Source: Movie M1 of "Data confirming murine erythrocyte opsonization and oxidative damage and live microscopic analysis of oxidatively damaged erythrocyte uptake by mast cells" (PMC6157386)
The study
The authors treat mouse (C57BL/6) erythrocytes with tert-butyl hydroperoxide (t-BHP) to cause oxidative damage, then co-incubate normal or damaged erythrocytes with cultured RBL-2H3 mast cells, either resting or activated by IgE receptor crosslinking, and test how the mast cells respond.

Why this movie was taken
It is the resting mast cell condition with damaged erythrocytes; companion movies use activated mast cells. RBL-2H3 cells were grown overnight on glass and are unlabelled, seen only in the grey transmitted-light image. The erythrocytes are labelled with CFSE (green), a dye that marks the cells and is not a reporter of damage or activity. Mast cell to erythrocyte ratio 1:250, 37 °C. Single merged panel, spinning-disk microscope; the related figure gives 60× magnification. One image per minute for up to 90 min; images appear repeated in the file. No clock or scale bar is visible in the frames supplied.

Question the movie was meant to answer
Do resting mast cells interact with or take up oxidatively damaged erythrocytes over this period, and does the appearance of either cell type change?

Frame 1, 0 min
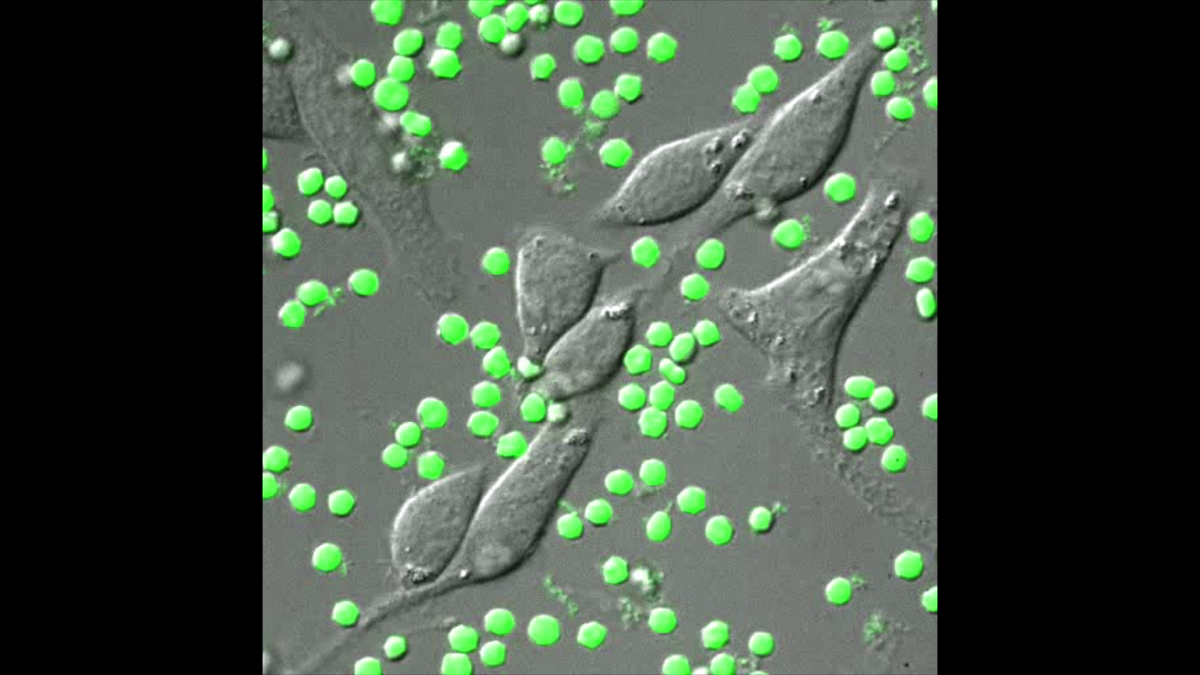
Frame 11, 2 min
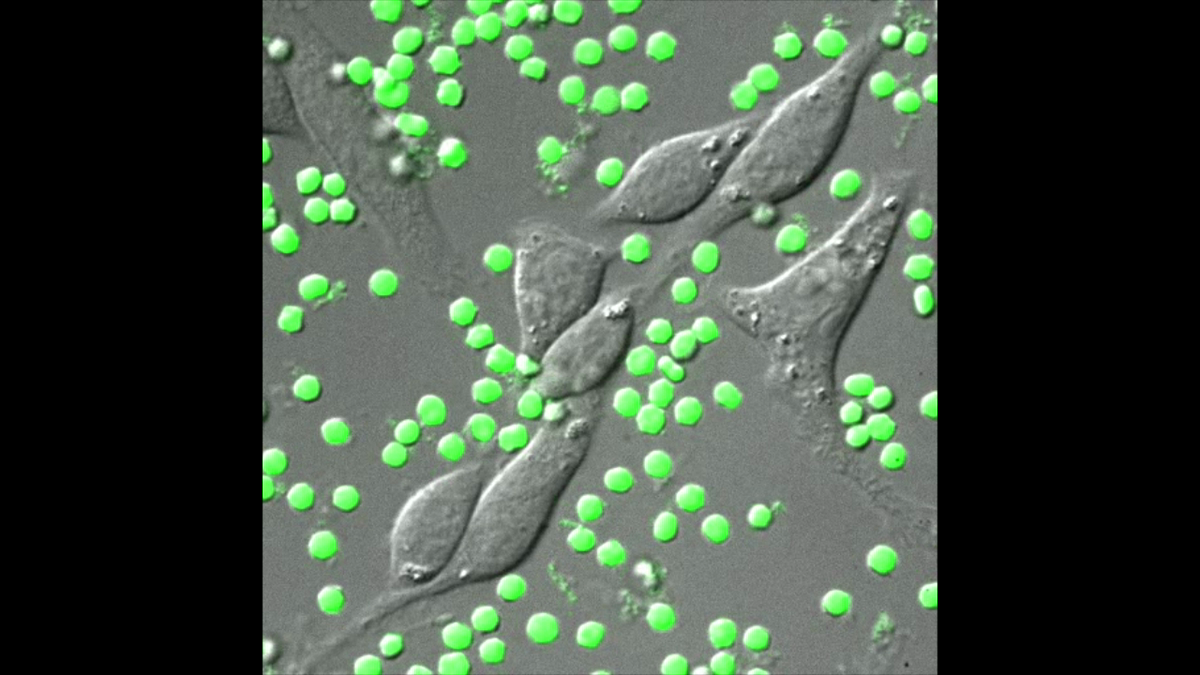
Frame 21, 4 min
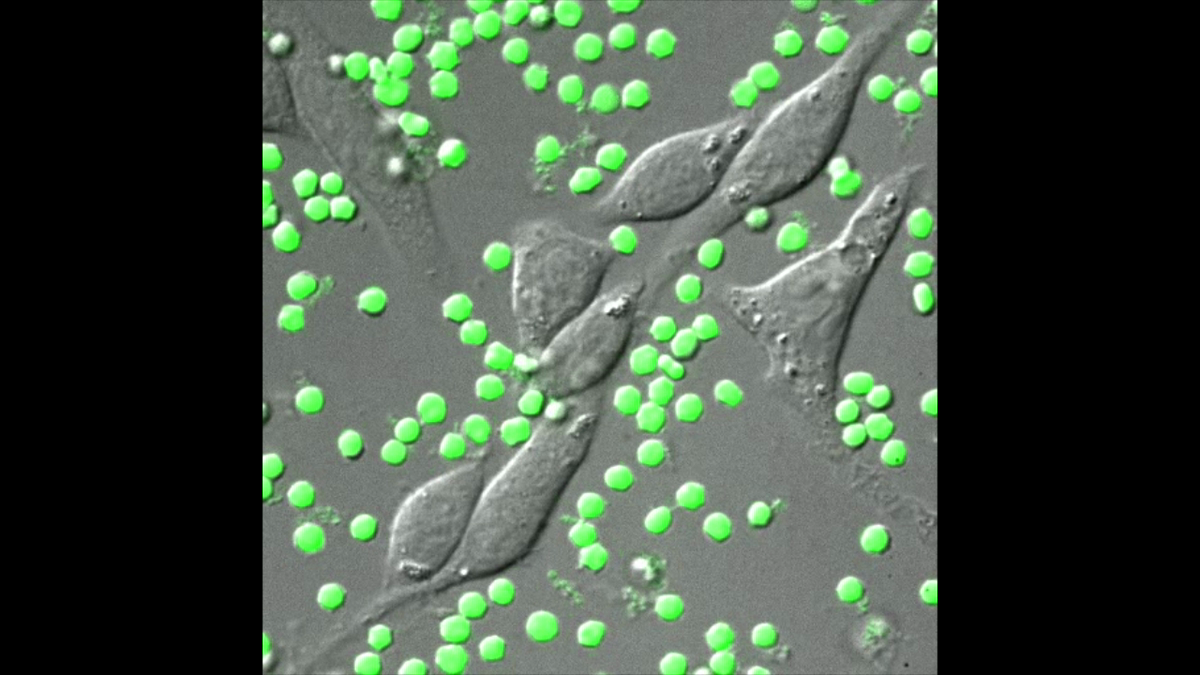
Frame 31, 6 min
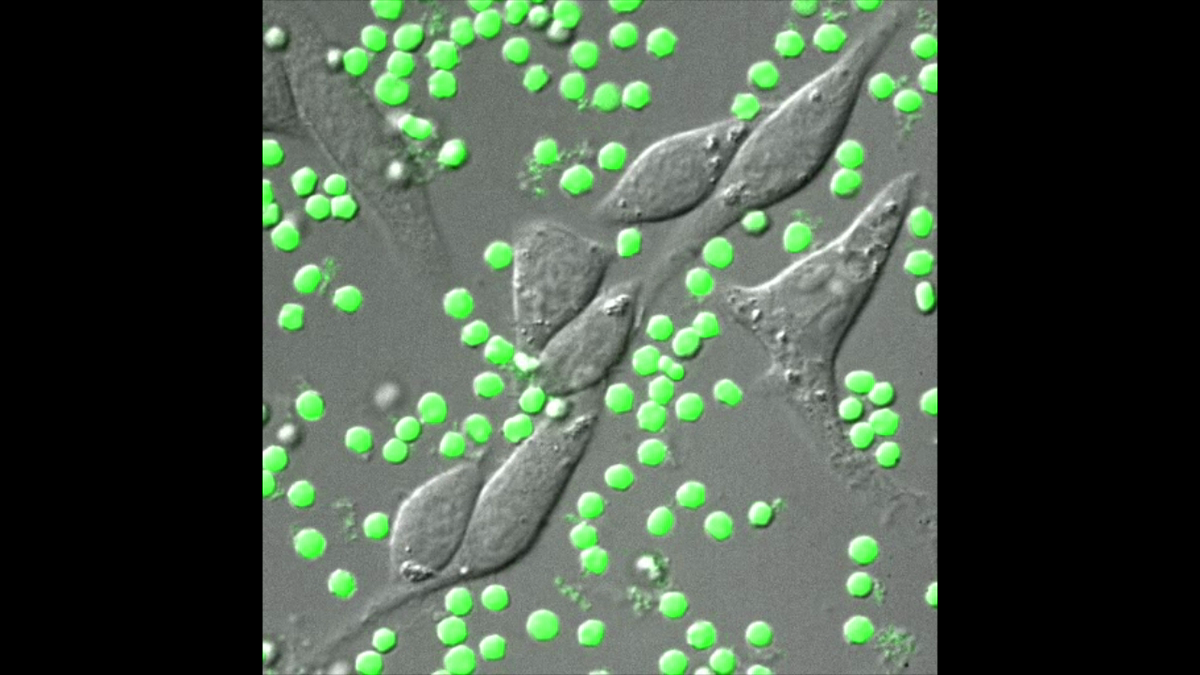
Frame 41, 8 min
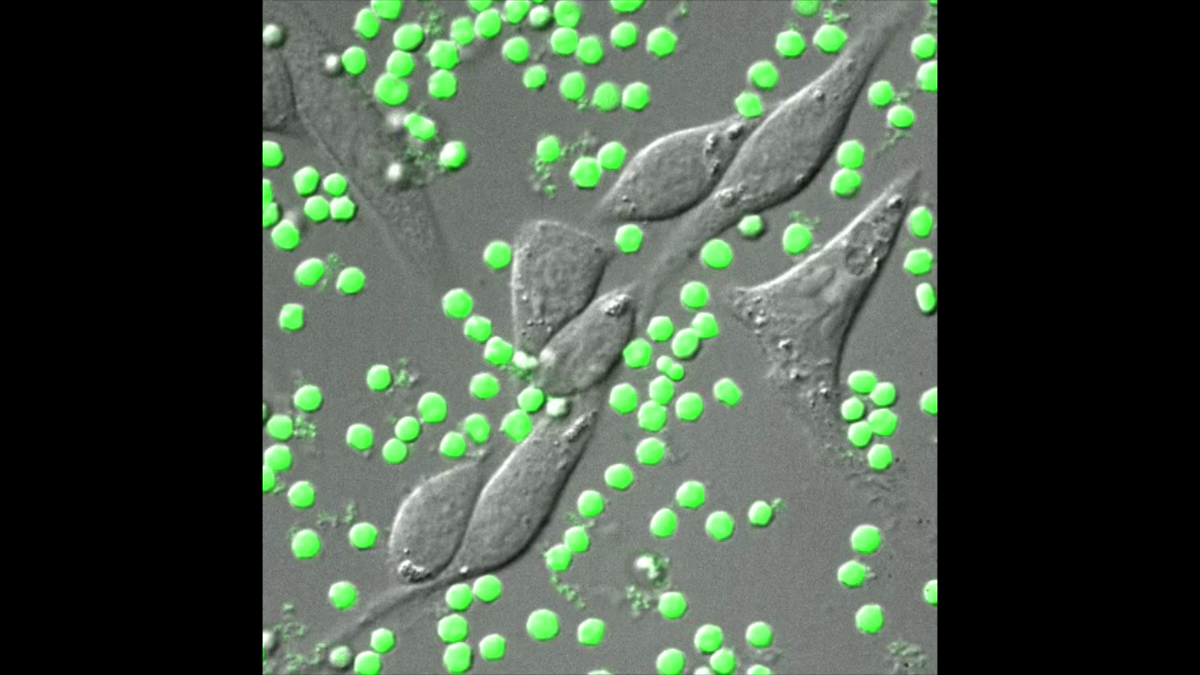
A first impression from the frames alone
Neighbouring damaged erythrocytes lose CFSE one after another at the mast cell margin. Frames: the wedged erythrocyte has lost nearly all CFSE by about 24 min, its upper neighbour fades from about 39 min without recovering, and the lower one flickers and fades for good after about 61 min. All keep refractile outlines, and erythrocytes on open glass stay bright, so general bleaching is excluded. The order roughly follows distance from the wedged cell. Established knowledge: fluorescein-type dyes dim at acid pH, so loss of signal inside an acidified compartment could look like this without lysis. Inference: the candidates are lifting onto the mast cell, lysis at contact, or engulfment with acidification. The lower cell's recoveries favour height for its earlier dimming, but the one-way loss in the other two is unexplained.

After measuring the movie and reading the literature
Red cells pale, sometimes reversibly, beside mast cells
Green-dyed red blood cells wedged between mast cells turn pale in this movie, but three of the six followed cells that were fully pale at some point were also seen to turn green from that state, so paling alone does not show lost dye and most likely reflects cells leaving the thin imaged layer.

What would decide this is missing: there is no z-stack, second dye or outside label, so the height of the pale erythrocytes is inferred, not measured.

The claim is that neighbouring oxidised erythrocytes lose their dye one after another where mast cells meet, and that the one-way loss in two of them needs a biological cause.

The paling is real. Wedged cell A, partly pale at the start, reaches 12 by file frame 125 and stays there; neighbour B falls from about 125 to 12-16; lower cell C from 131 to 8. Bright erythrocytes barely change (median 123 to 117).

The orderly sequence is not. C reaches the floor three times while B is still brighter, and returns twice above 100; B itself dips to 41 and returns to 103 before its last fade; a fourth body, D, is pale in the first image. The quoted times are probably doubled, since image numbers match Fig. 5 labels and that figure runs past the movie's end.

I followed seven hand-picked bodies. Six were fully pale at some time, and three of those six gained green from that state: C, E and G. G, near another mast cell, fades over about ten images to B's and C's floor and is fully green by the last image. So paling alone is not evidence of lost dye. In the companion movies edge-on cells are half green and half white, and one normal erythrocyte between activated mast cells pales from 111 to 34, partly recovers to 82 and falls again, so paling is not confined to damaged cells or resting mast cells.

Established knowledge: a spinning disk collects fluorescence from a thin layer, while the transmitted image shows bodies outside it. The merged display also clips green where grey is bright, which builds in part of the grey/green anticorrelation.

Evidence against me: A, D and B's final fade never recover in the file, and the final floors of A, B and C (about 20, 18 and 10 images) outlast the longest floor that recovered (about 5). A becomes granular within the upper cell outline. E's second fade goes with darker, not brighter, grey.

I therefore put leaving the imaged layer at about 75%. Engulfment with acid quenching stays open, mainly for A. The paper marks these same bodies in Fig. 5 as interaction and uptake without mentioning dye loss; this movie's paling does not by itself establish uptake. 3D or two-colour imaging would. No new biology is claimed.

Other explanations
1. Engulfment with acid quenching of CFSE, about 15% for A or the final fades of B and C. For: lasting loss, A's granular outline, Fig. 5 uptake arrows here; eGFP cargo dims in acid phagosomes (PMC11024195). Against: C's jumps from 11 to 115 between successive images and G's full recovery show the same pale look without lasting loss. Untested for A.
2. Lysis at contact, about 4%. Against: pale bodies stay refractile and green returns in 3 of 6. Fig. 6 late panels show flat grey cells in greening medium, which looks different.
3. Bleaching, about 1%: bright-cell median 123 to 117. A loss wave between neighbours, about 1%: B/C order not kept.
4. Clipping alone, about 4%: real, but late B and C values of 8-16 include many unclipped pixels.

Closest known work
Nearest: PMC6157386 (opened): same cells, read as interaction and uptake. What is left beyond it: only the measurement that paling is sometimes reversible, a caution about reading the movie, not new biology. PMC13163024 (passages read): oxidised erythrocytes taken up by endothelial-like cells within minutes; different cell, no CFSE fading in the passages read. PMC5586347 (passages read): CFSE-labelled erythrocytes in macrophage phagosomes; no live fading in the passages read. PMC8191298 (passages read): commentary on 3D time-lapse imaging of erythrocyte engulfment, the depth information missing here. PMC11024195 (passages read): tandem mCherry-eGFP cargo probe, the two-colour control missing here; not CFSE or erythrocytes.

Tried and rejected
General bleaching: rejected, bright-cell median 123 to 117. Automatic pale-body detection failed, picking up rims of mast cells and green cells, so the seven bodies are hand-picked and no field-wide rate is claimed. Grey/green correlation: kept only as weak evidence because clipping builds it in. Order by distance from A: not kept by B, C or D. F: dims to 47, regains 77, never reached the floor. M3 reversal: body continuity f151-f156 judged by eye, green dim. Identity of C across 2-image jumps and of E late is also by eye. Literature: seven searches found no report of sequential CFSE loss at mast cell edges.

